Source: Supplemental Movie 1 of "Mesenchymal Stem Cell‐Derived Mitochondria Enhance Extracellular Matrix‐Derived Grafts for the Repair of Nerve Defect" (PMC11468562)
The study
The authors isolate mitochondria from human umbilical cord mesenchymal stem cells, add them to cultured primary Schwann cells, and load them into acellular nerve grafts used to bridge a rat sciatic nerve defect, to test what the mitochondria do in each setting.

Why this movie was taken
To watch live Schwann cells in the presence of the isolated mitochondria. Primary Schwann cells came from sciatic nerves of 3-day-old Sprague-Dawley pups (a rat strain, although the methods say mice). They were plated in a 6-well plate for 24 h, then mitochondria were added at 20 µg/mL and the plate went straight into a high-content imager (Operetta CLS). Single panel: grey is brightfield; red (Alexa 594 channel) is MitoTracker Red CMXRos, with which the donor cells were stained before isolation. The Schwann cells were not described as carrying a dye in this recording. The methods state one image every 5 min for 12 h; the file has 41 frames, so the real frame spacing is unsure. No clock or scale bar is visible in the frames supplied.

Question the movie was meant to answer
Where is the red mitochondrial label relative to the Schwann cells, and does this change over the recording?

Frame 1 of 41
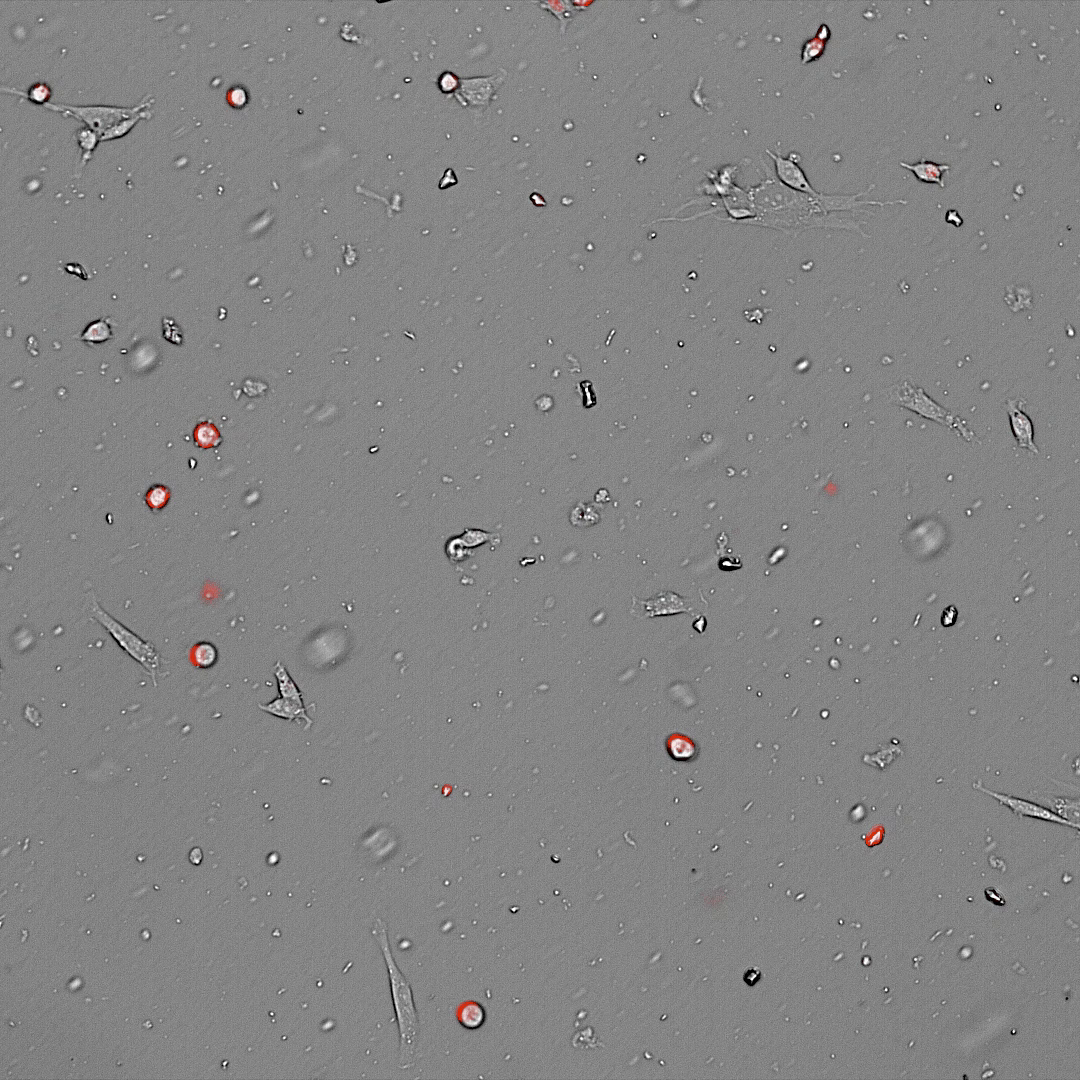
Schwann cells, the glia that wrap peripheral axons, are being offered mitochondria from another cell type. After nerve injury they normally dedifferentiate, migrate, clear myelin debris and support regrowing axons, all of which demand energy. In other cell types, isolated mitochondria can be taken up by endocytosis or macropinocytosis; this recording asks whether the donor label becomes associated with Schwann cells. MitoTracker Red CMXRos loads according to membrane potential and then binds protein thiols, so its signal marks where dye went, not whether mitochondria still work, and leaked dye could stain recipients.

One day after plating, the culture is sparse. Several cells have attached as slender spindles with one or two processes, typical of Schwann cells, while a broad, thin cell in the upper-right cluster may be a contaminating fibroblast. Most spread cells show no detectable MitoTracker. The label is strongest in rounded, refractile bodies and a few fragments; these are far too large to be single mitochondria and could be poorly attached or dying Schwann cells, or intact donor cells carried through isolation. A few small attached cells already carry signal, so the baseline is not label-free. The many fine particles are mostly unlabelled, and could be preparation debris or mitochondria too dim to detect.

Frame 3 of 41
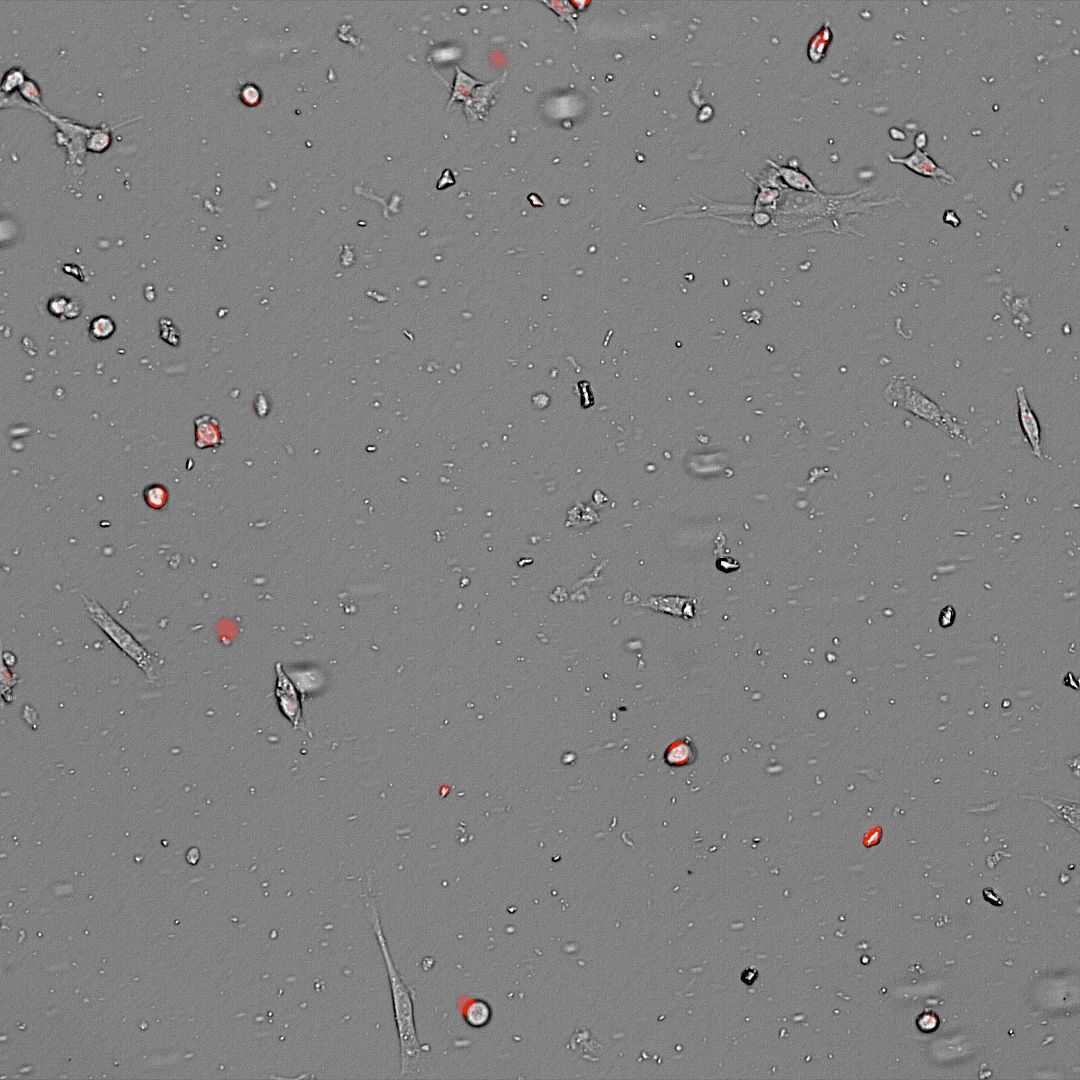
Some of the strongly labelled rounded bodies are evidently living cells, because one of them spreads during this interval. Beside the flattened cell near the top, a round MitoTracker-positive cell first elongates and then puts out pointed processes, carrying its label into an attached shape, probably through integrin adhesion and actin-driven protrusion. This weakens the idea that these bodies are all dying. It also means a labelled, spread cell need not have just acquired mitochondria; it could have been labelled before, or even be a carried-over donor cell. The reverse also occurs: a small attached cell on the left stretches briefly, then rounds up. A brighter round cell nearby grows lobes at its margin, either blebs or early spreading.

Faint MitoTracker is now easier to see in a few small spindle cells, consistent with early uptake, though dye transfer or a thicker cell body concentrating existing signal would look similar. The long, thin Schwann-like cells remain without obvious label, so any gain is uneven so far.

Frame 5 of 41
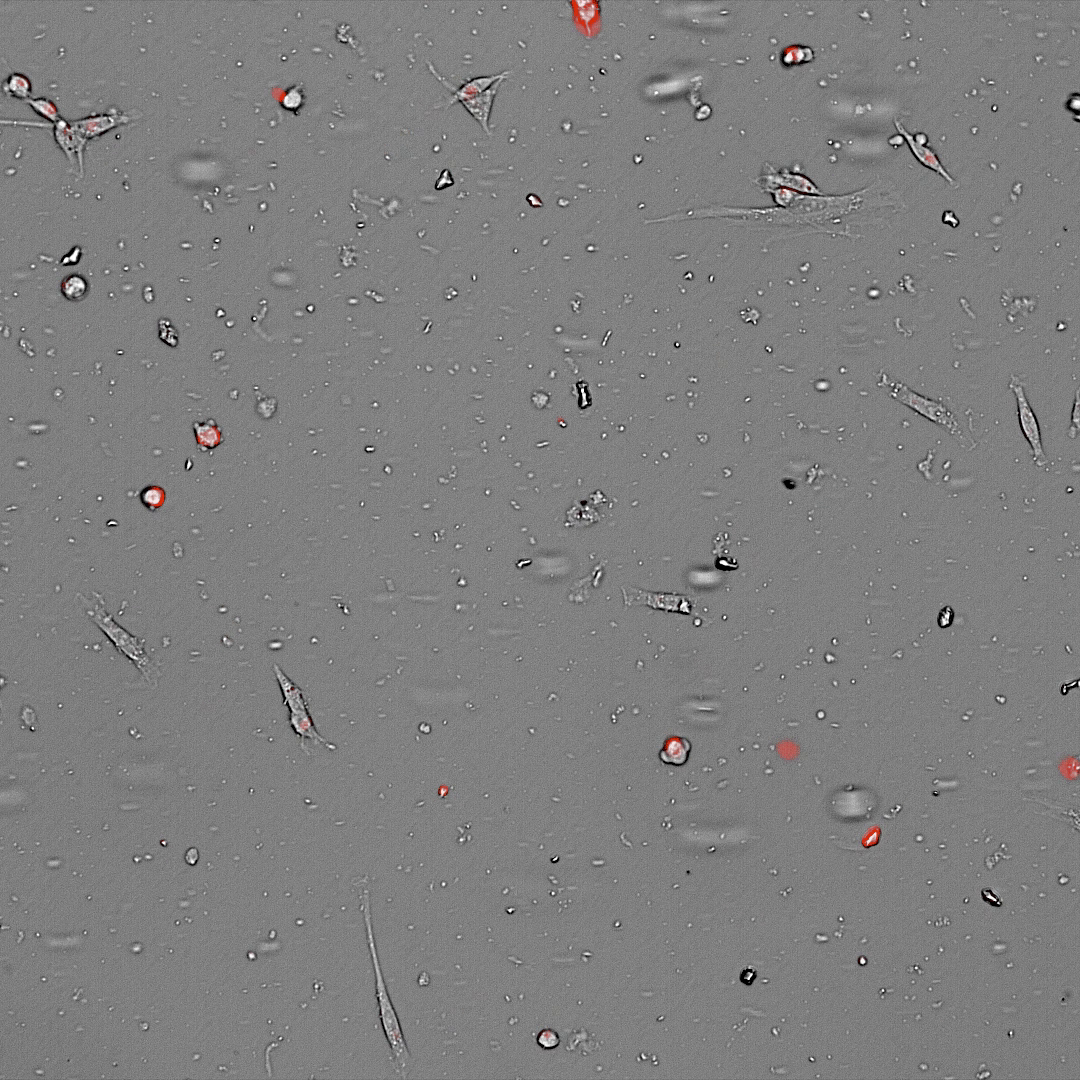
More labelled cells are settling and polarising, so MitoTracker is appearing in attached cells partly because cells that already carry it are changing shape. In the upper-left cluster, a rounded cell resting on a flatter one gains visible signal and then stretches into a spindle with label in its body. The small labelled cell near the upper-right cluster also lengthens, probably as actin-driven protrusions take hold and its cortex relaxes.

Not every rounded cell spreads. The brightly labelled one in the lower right is smooth at first, then bulges into lobes that lack the label, which stays central. This suggests blebs, where pressure pushes membrane off the cortex ahead of organelles, and could mean stress, early death or failed adhesion.

The small spindle left of centre shows label near one end, compatible with uptake, but no labelled particle is seen entering it. Long Schwann-like cells remain nearly unlabelled. Blurred labelled bodies drift above the cells, so overlap alone cannot show internalisation.

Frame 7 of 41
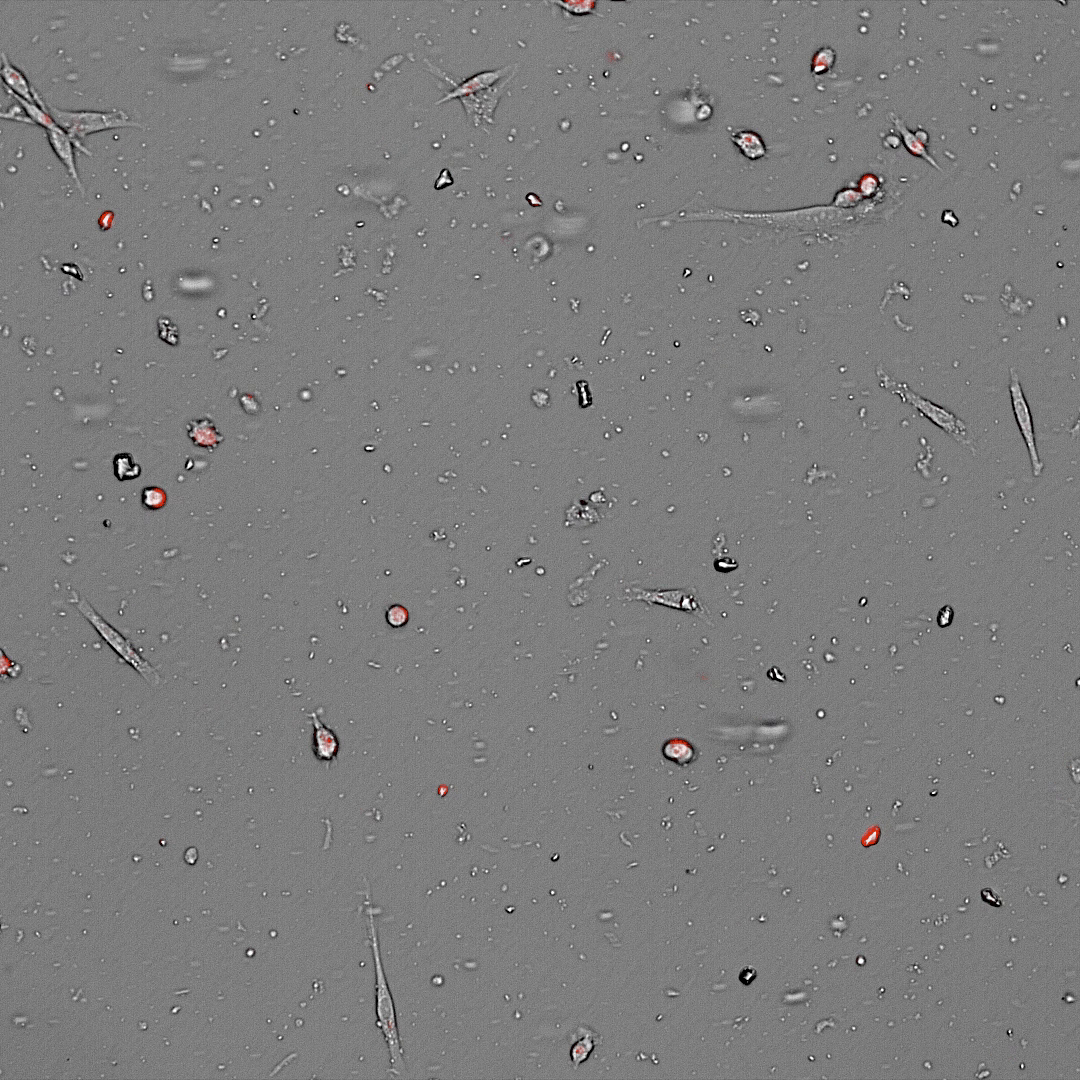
Cells carrying MitoTracker are switching between rounded and spread states, so brightness partly follows cell shape. The small spindle left of centre pulls in its processes, becoming a compact, two-lobed body and then a teardrop with one short process. Its label looks more concentrated, as expected if actomyosin contraction packs the same organelles into a thicker cell, so this is not evidence of further uptake. Labelled cells lying on the broad, flat cell also round up, while that cell stays almost unlabelled.

Others do the opposite. A labelled round cell settles above the broad cell and soon becomes pointed, and the round cell at the bottom begins to extend. The lobed cell on the left now has a short, spiky margin, favouring early spreading.

Shape is not the whole story. Several anchored labelled cells are by now dimmer than at the start, by about a quarter to more than a half, including one that has stayed round, while the bright lower-right fragment holds steady. These cells are probably losing dye or bleaching. The lower-right cell's label-free lobes shift and shrink without disappearing, as dynamic blebs do, so stress or failed adhesion remains possible. Long Schwann-like cells show at most faint, inconsistent specks; clear uptake remains unproven.

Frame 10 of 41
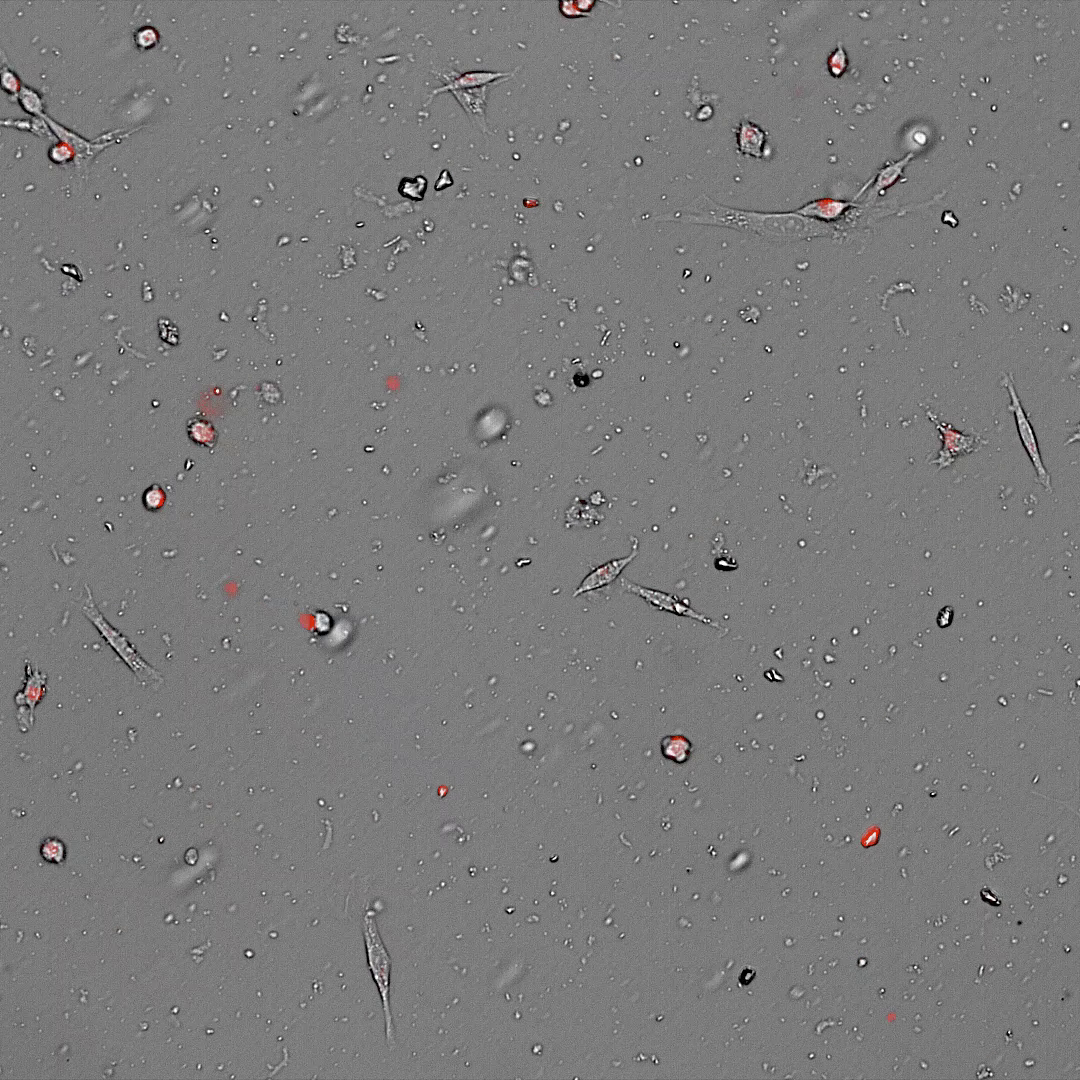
Label that overlaps a Schwann cell is not necessarily held by it. The long spindle on the left briefly carries a strong MitoTracker streak along its body, yet is almost label-free one frame later and remains so. The bottom spindle likewise has a bright spot at one end for one frame, then only faint specks. Internalised mitochondria should not leave so quickly, so labelled material probably passed over or clung briefly. One loose round cell now shows its label beside its body, implying that moving objects shift between channel exposures.

A better candidate is the granular, almost unlabelled spindle on the right, which pulls in to a stellate shape within one frame as label appears across its body and persists. A round, refractile body carrying some label presses against it in that same frame and is gone by the next. Contact with it could have delivered mitochondria or dye; uptake from the medium, or contraction concentrating dim signal, could also explain the gain. Because the label stays after the visitor leaves, it differs from the passing streaks.

Adhesion is also turning over: the teardrop cell rounds up and disappears, probably detaching, while a flat granular cell near the centre gathers into a faintly labelled spindle.

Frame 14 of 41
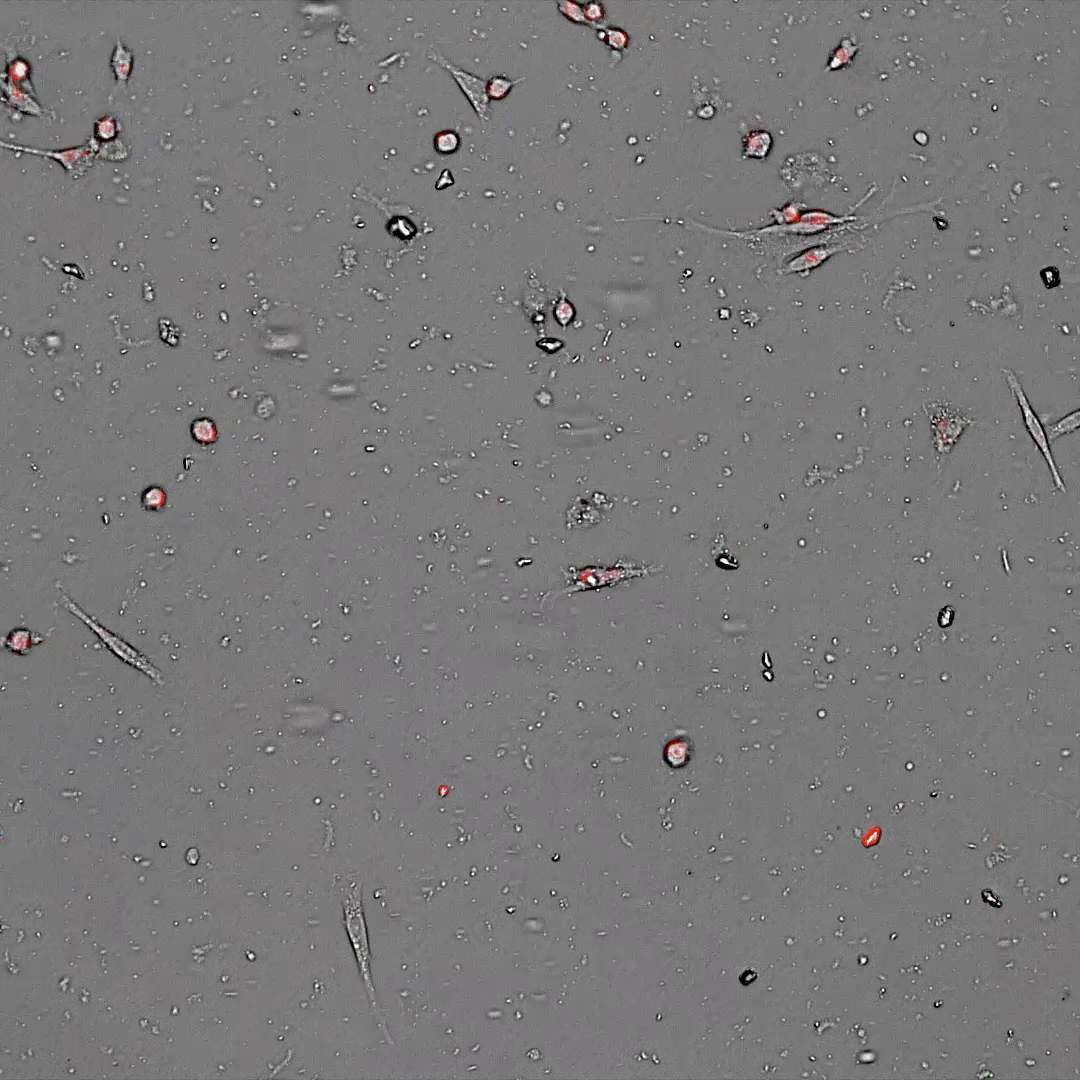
Label is mainly arriving inside whole cells that settle and spread. Beneath the broad, flat cell, a loose round body, its label displaced by motion between exposures, lands as a MitoTracker-positive sphere, grows points and becomes a spindle within about three frames. Another lands nearer the centre and begins to taper. Such cells can look like new recipients although they came labelled.

Contact and contraction can also change the signal abruptly. In the central pair, the almost unlabelled spindle pulls in its long process and folds against its faintly labelled neighbour within one frame, and strong label then appears at that end. The pair's displayed signal and its labelled area both rise about threefold in that frame. Actomyosin packing can lift dim organelles above the visible floor, but it should not by itself enlarge the labelled area, so uptake or a labelled body joining the pair stays open; fusion cannot be inferred. Conversely, the right-hand stellate cell flattens and its persistent label becomes fainter and more scattered.

Contact alone does not visibly share label: a labelled cell near the top rounds up beside a triangular partner that stays nearly label-free, as do the long Schwann-like spindles.

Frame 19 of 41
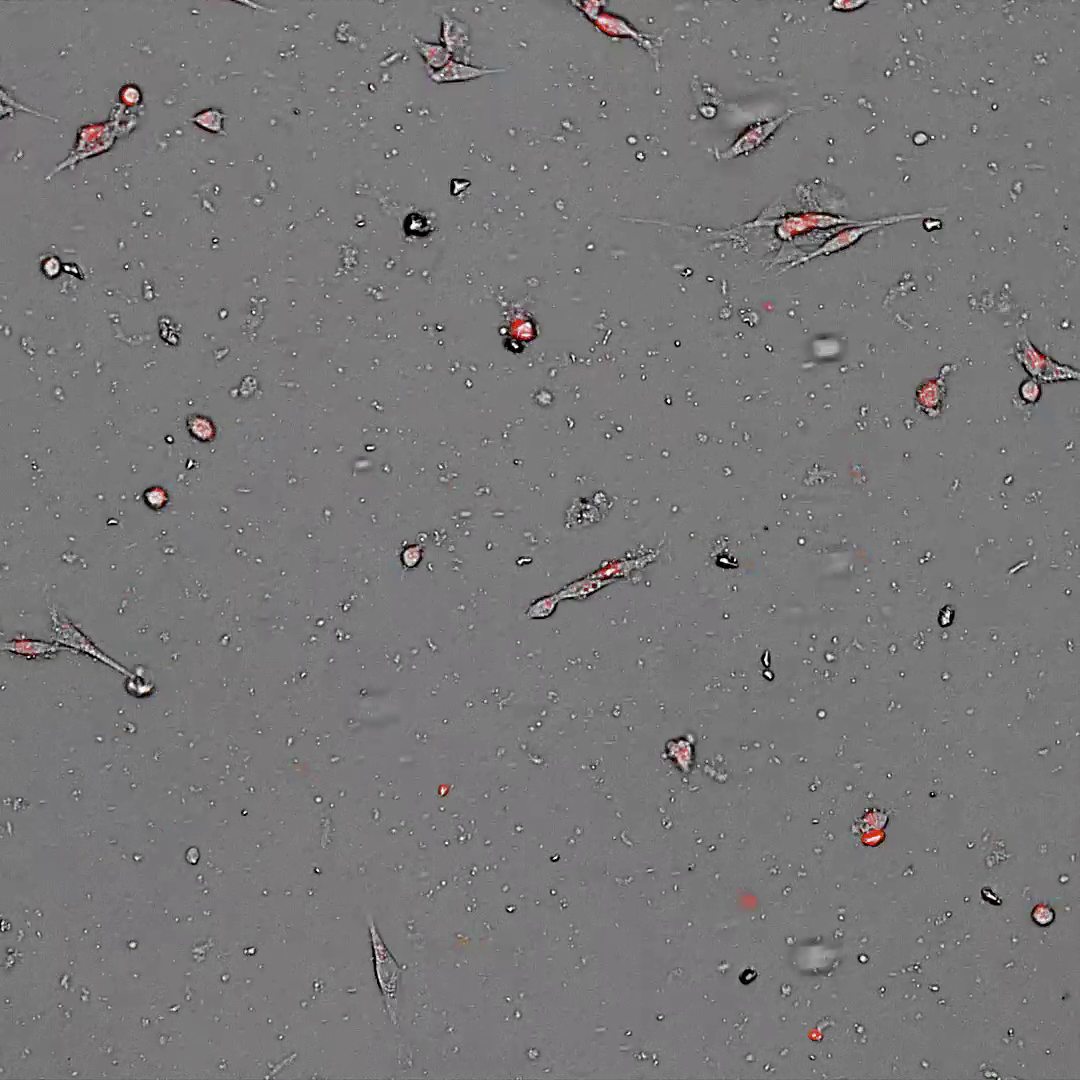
Labelled cells are still settling onto attached ones, and shape continues to control how bright the MitoTracker looks. Near the top, a loose labelled cell lands beside the labelled cell and its triangular partner, attaches to the partner, and the three draw into a compact, strongly labelled group. They then open into three lobes with fainter, scattered signal, partly leaving the field. The third cell contributes label; actomyosin contraction and overlap probably explain much of the rest of the quick rise and fall. The central pair reopens with label in patches along a longer chain. A labelled round cell touches the tip one frame before a bulbous end appears there, so the bulb is probably that newcomer spreading.

Another cell lands beside the bright fragment at lower right and spreads against it, but the fragment persists, so engulfment is not shown. With these arrivals, displayed label across the field rises by about half or a little more, while the fragment itself stays nearly constant.

At the right edge, a long Schwann-like spindle gives way to a compact labelled cell and a labelled round one. This could be contraction or uptake, but its neighbour already carried label, so identity is uncertain. The left spindle stays nearly label-free despite touching a labelled cell, while the shortened bottom spindle shows only faint specks.

